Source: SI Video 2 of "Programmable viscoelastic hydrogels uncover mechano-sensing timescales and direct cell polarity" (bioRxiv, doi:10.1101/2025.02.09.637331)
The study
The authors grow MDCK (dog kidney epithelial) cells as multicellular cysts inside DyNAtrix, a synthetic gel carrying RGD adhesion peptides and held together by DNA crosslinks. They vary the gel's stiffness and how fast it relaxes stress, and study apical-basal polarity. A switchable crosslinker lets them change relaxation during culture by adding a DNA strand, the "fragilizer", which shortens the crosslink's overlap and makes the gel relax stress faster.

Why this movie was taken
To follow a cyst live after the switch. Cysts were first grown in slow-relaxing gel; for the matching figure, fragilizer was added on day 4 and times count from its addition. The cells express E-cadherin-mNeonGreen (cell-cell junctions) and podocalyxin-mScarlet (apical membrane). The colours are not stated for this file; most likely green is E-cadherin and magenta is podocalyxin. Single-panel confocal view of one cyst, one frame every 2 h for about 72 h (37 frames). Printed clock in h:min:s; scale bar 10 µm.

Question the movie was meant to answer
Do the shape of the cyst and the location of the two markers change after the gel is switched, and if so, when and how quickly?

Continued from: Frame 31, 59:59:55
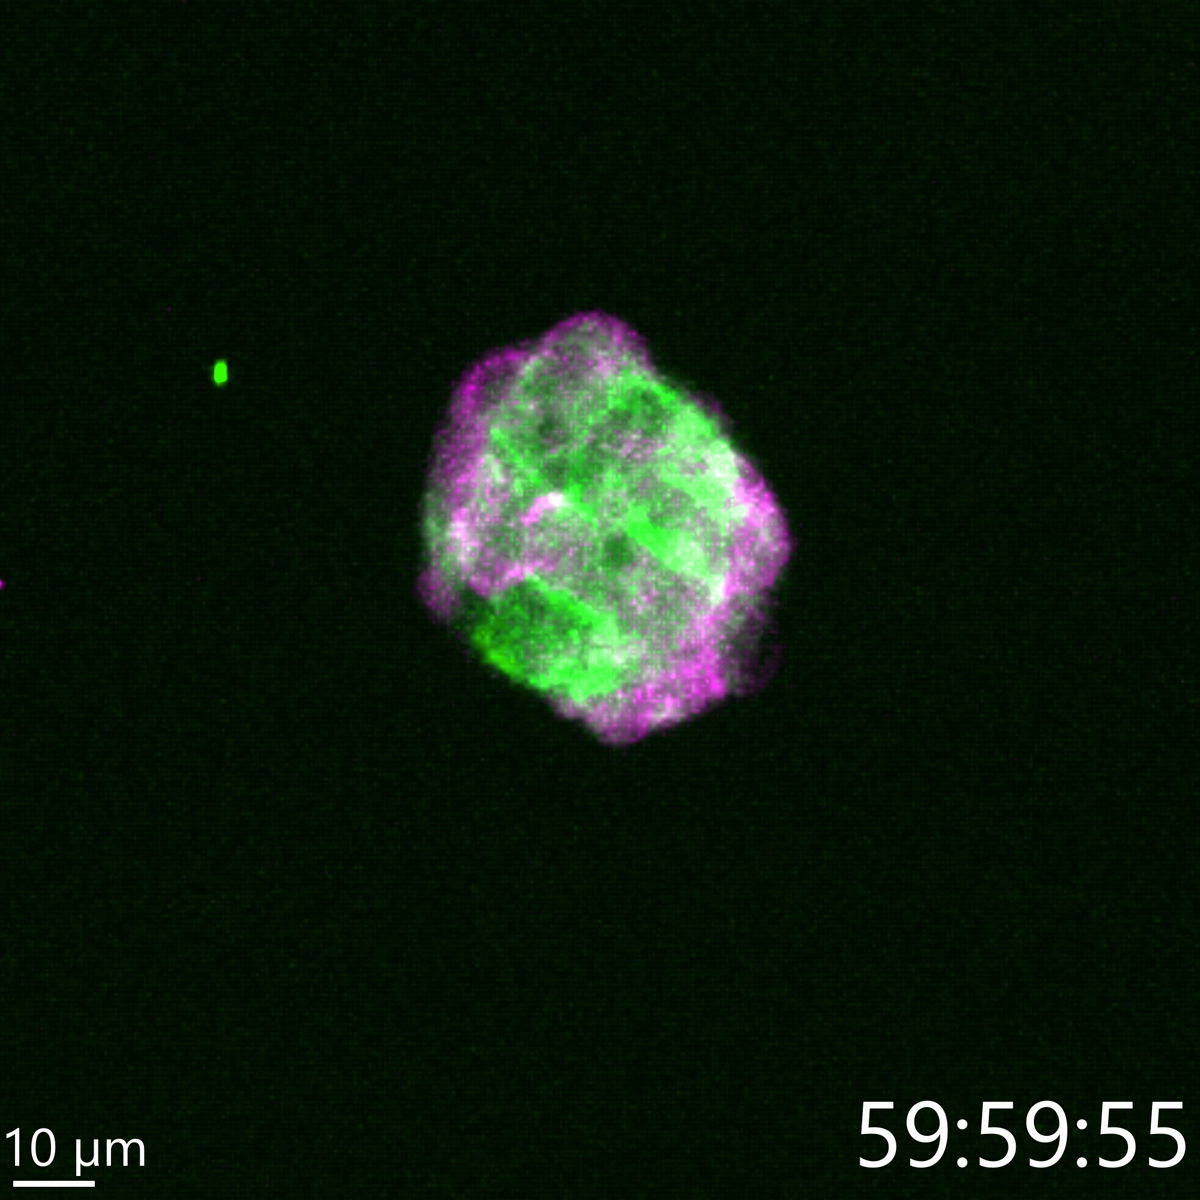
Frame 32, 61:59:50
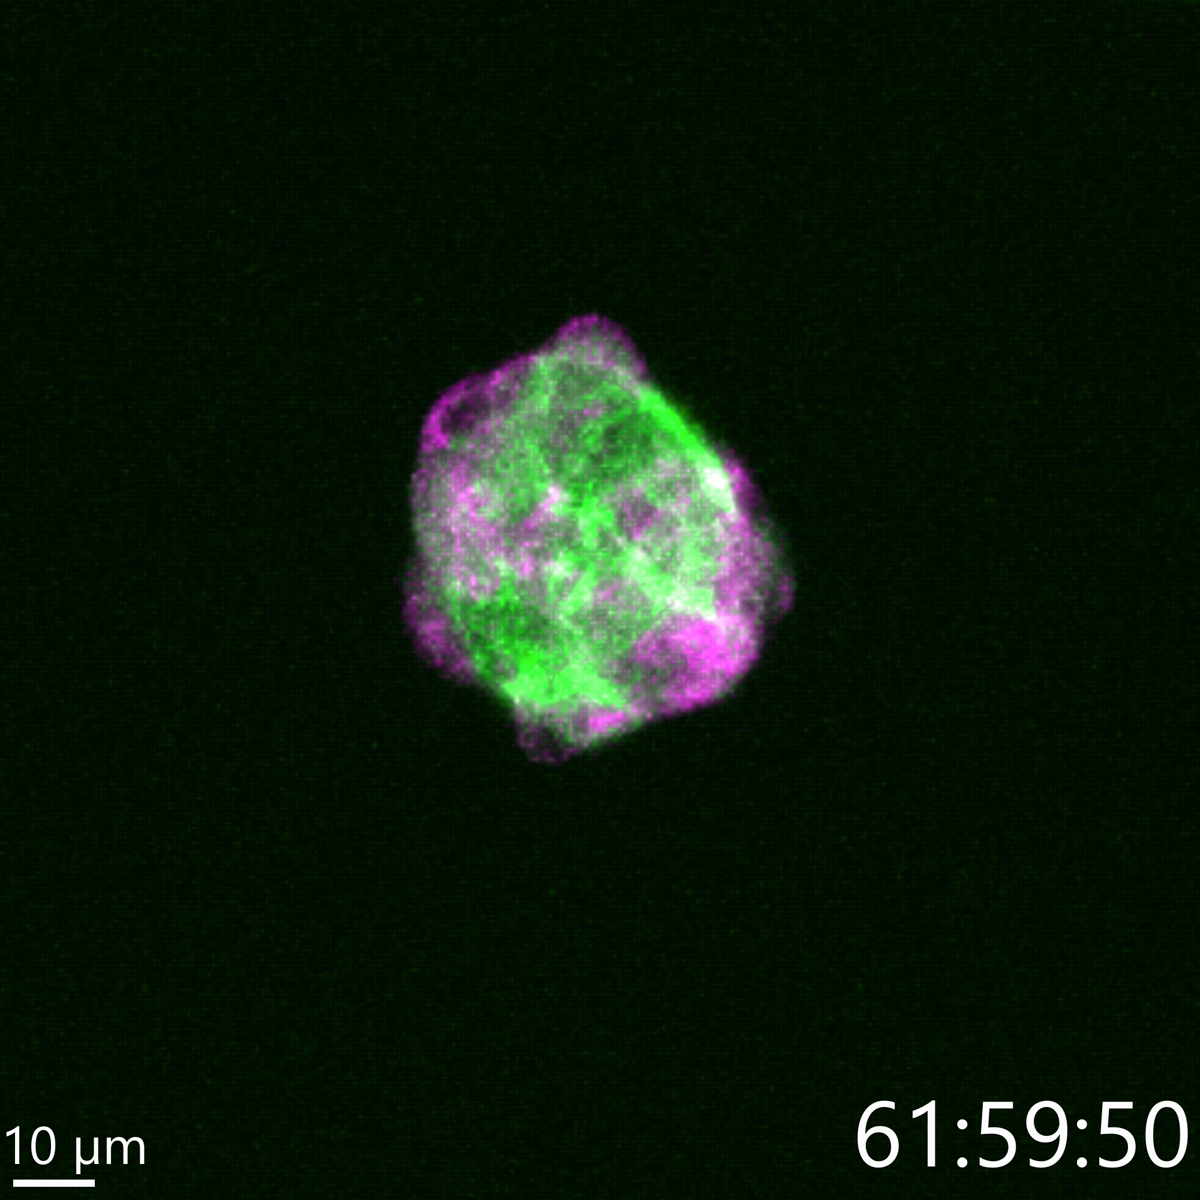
The inverted cyst is redistributing its outer apical surface: one podocalyxin-poor face is being covered while another becomes clearer on the opposite flank. Beside the E-cadherin-rich cell group, one podocalyxin-positive lobe now extends farther along the exposed face and a small new one bulges at its other end, leaving only a short stretch uncovered. Outer cells are probably sliding over this group, though rotation could look similar. This weakens my idea that the face belonged to cells with a fixed lack of outer apical surface.

On the opposite flank, E-cadherin sharpens into a straight line at the rim with almost no podocalyxin outside it, perhaps a taut lateral or basal-like surface facing the gel. Podocalyxin also concentrates in a broad, rounded outer cell or lobe, probably as slanted apical membrane or vesicles. The central streak shrinks to a small spot, so it was not a growing lumen, and the faint rounded outline is gone. The cyst spans about 56 by 48 µm, little changed.

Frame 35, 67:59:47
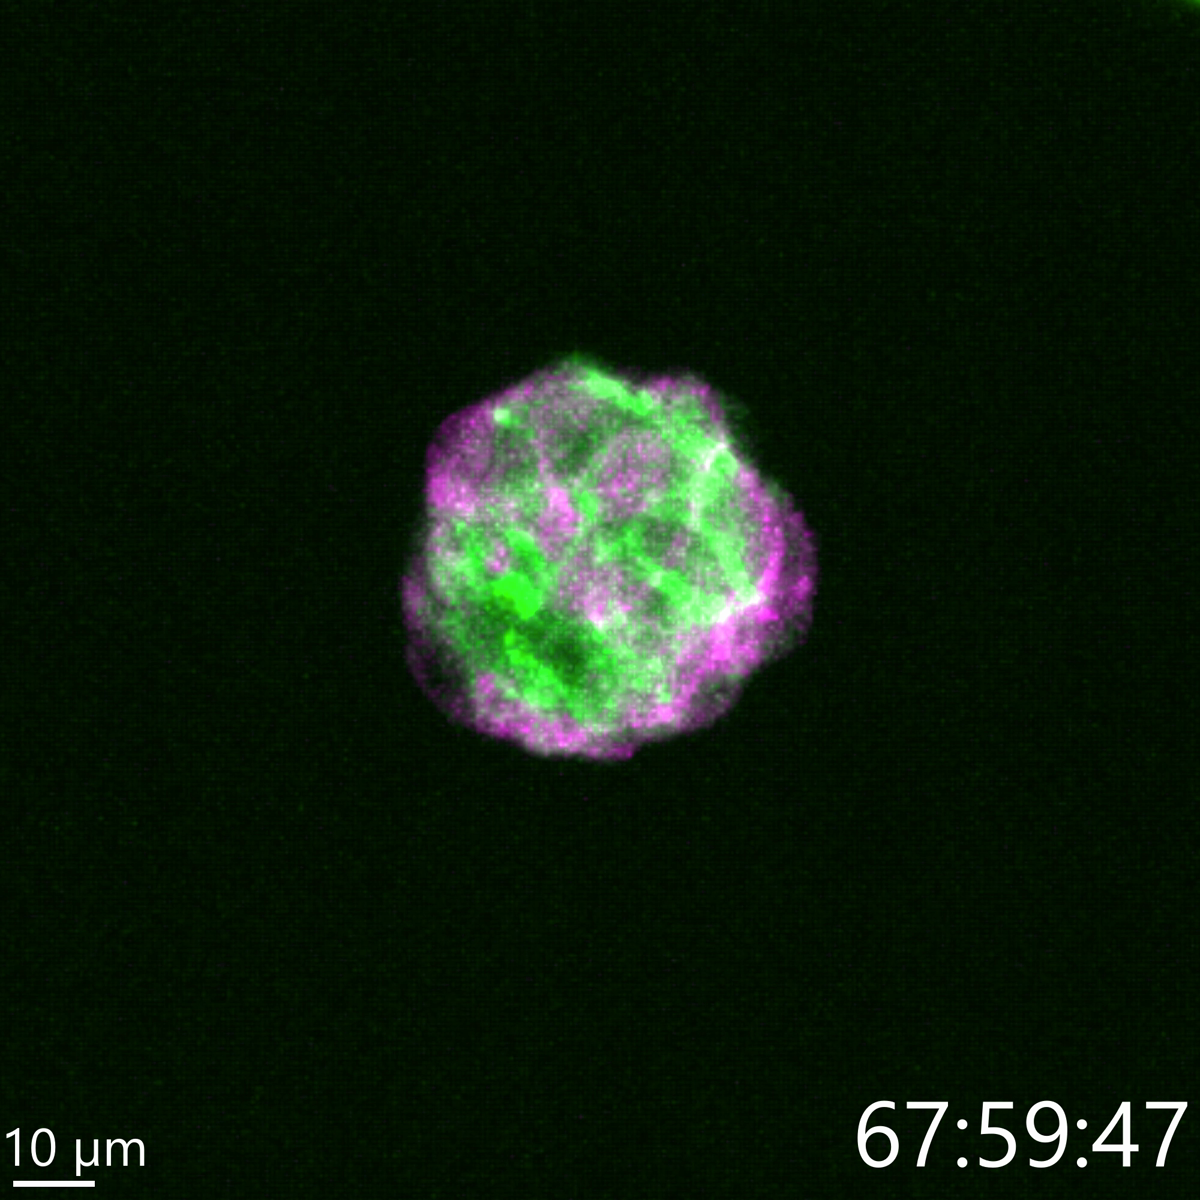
The inverted cyst is rounding up overall, though still lobed, as podocalyxin-bearing outer cells enclose the E-cadherin-rich group that had faced the gel. By sixty-four hours a podocalyxin-positive lobe has broadened beside that group; by sixty-six a pale layer runs around it, and it stays covered at sixty-eight. This supports outer cells spreading over more adhesive neighbours, though the buried cells could instead have moved inward, or the cyst could have rotated.

On the opposite flank, the taut E-cadherin line loses its sharp edge and podocalyxin-positive lobes now lie outside much of it, so that exposed face was also temporary. A short E-cadherin-rich stretch appears at the rim nearby by sixty-eight hours, so coverage remains incomplete. Inside, a long straight contact forms by sixty-six hours, then breaks into shorter segments, and no stable lumen appears. The cyst measures about 51 by 49 µm and has lost its earlier elongation, yet its section is about 5% larger in area and its surface is as notched as before, so the cells have regrouped rather than drawn back to a smooth ball.

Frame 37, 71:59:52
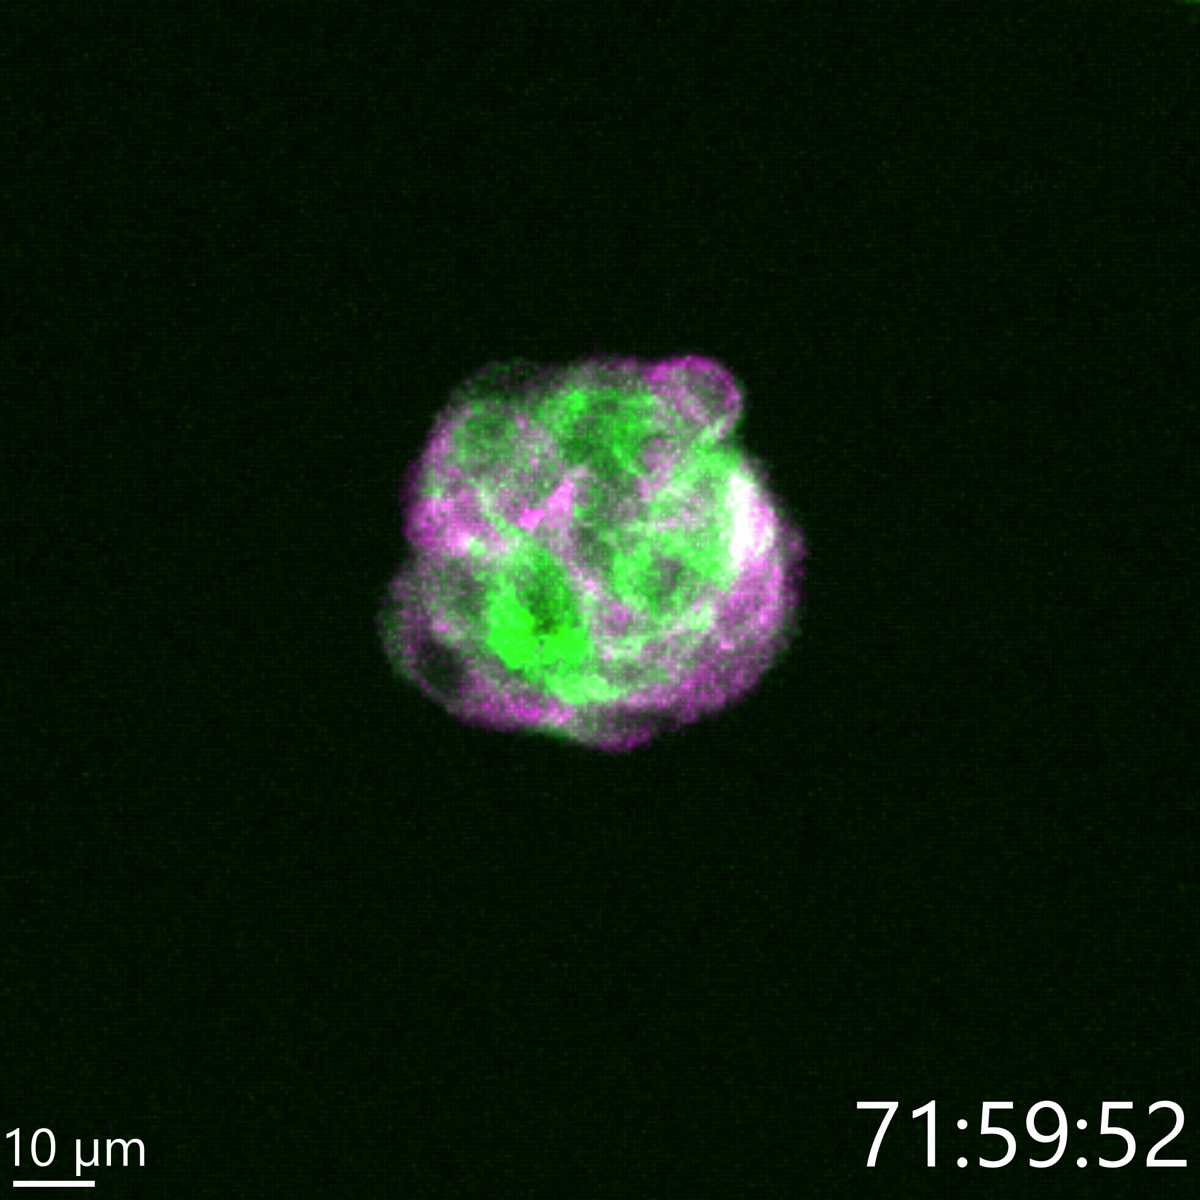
The inverted cyst is still remodelling at 72 hours, and its rounder outline at sixty-eight did not last. By seventy hours several pale, podocalyxin-edged domes swell from the surface. By seventy-two one dome has become a distinct knob beside a notch, while others flatten or merge, and the span goes from about 57 to 53 µm. Outer cells probably bulge and relax against the yielding gel, although blebs could contribute. The section is now about 60% larger in area than at 0 h; with no open lumen visible, this is more likely added cell material than trapped fluid, although a changed plane could add to it.

E-cadherin draws into a bright mass around one cell profile, so strong adhesion persists beneath the podocalyxin-rich cells. Both markers overlap brightly just inside one flank, perhaps where tilted apical and junctional membranes stack. An internal podocalyxin patch persists and sharpens, so a small apical pocket between cells is possible despite my earlier doubt.

Polarity thus switched between 26 and 28 hours, became nearly complete at the rim by 30, and never reverted, though coverage stayed uneven; distinct knobs and clefts came mostly about 20 hours later. This cyst alone, without an unswitched control, cannot prove that faster relaxation caused it.

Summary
This MDCK cyst holds its cells together through E-cadherin and sends podocalyxin to whichever surface is apical. In other cultures, matrix signals through β1-integrin set that choice (PMC11609601, PMC3399788). At 0 h the cyst was a round ball about 39 µm across, with podocalyxin in a lobed central domain and E-cadherin along radial contacts and the outer edge. Through 26 h the central domain deformed repeatedly but stayed inside, the outline became slightly oval, and the outermost rim gained no lasting podocalyxin. Between 26 and 28 h podocalyxin at the rim rose about fourfold and E-cadherin there fell by about a third, while internal domains remained. By 30 h the outer layer was nearly continuous; the old central domain was largely gone by 32–34 h. Cells may have rerouted apical membrane in vesicles, or the lumen may have opened and turned outward; the frames do not decide. A brief notch and lobe appeared at 32 h, bumps returned from 38 h, and knobs and clefts were clear from about 48 h to 72 h, while cells kept rearranging around shifting E-cadherin-rich contacts. Podocalyxin coverage stayed mostly outward but patchy. The section area grew by about 60% over 72 h, a quarter of the starting area being added before the switch.

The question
The movie answers the descriptive question clearly for this cyst: both shape and marker location change. Podocalyxin is internal at 26 h, lines much of the rim at 28 h and nearly surrounds the cyst by 30 h, so the rim switches abruptly, mostly within one 2 h interval, after a long delay. The authors likewise report about a day of lumen deformation without gradual basal podocalyxin, then a switch in under 2 h. A second switched cyst, in the companion movie, flips just as abruptly but between 44 and 46 h, so the delay varies. Shape changes more gradually: slight ovality from about 20 h, bumps from 32–38 h, and clear knobs and clefts from 48 h that persist in changing form to 72 h. The movie answers the causal question only partly. One optical plane of one cyst, without an unswitched control, cannot show that faster relaxation caused these changes, and marker identities are inferred from likely colours.

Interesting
1. Old and new apical surfaces coexist at 28 h after a long lag, suggesting a threshold followed by a rapid flip. One internal podocalyxin arm reaches the cyst margin at that time, and in the companion cyst a bright podocalyxin strand links the inner domain to the rim just after its flip. This makes lumen opening a real alternative to transcytosis. I am confident of the coexistence, less of the route. Imaging every few minutes in 3D with surface-labelled podocalyxin, Rab11 and a dye in the gel that can enter only an open lumen, with and without β1-integrin activation, would test this.

2. E-cadherin-rich cells show podocalyxin-poor faces to the gel at 52–62 h, then become covered by 66 h. Outer cells may engulf more adhesive or contractile neighbours; I am moderately unsure because rotation could look similar. Nuclear tracking in 3D, mosaic E-cadherin levels and myosin inhibition would help.

3. Distinct knobs and clefts follow inversion by about 20 h, although a transient lobe appears within about 4 h, so loss of a basal surface may weaken matrix grip and let cells round up. The order is clear here, the link a guess. Integrin and laminin staining, bead-based gel displacement and contractility inhibitors, compared across many switched and control cysts, would test it.

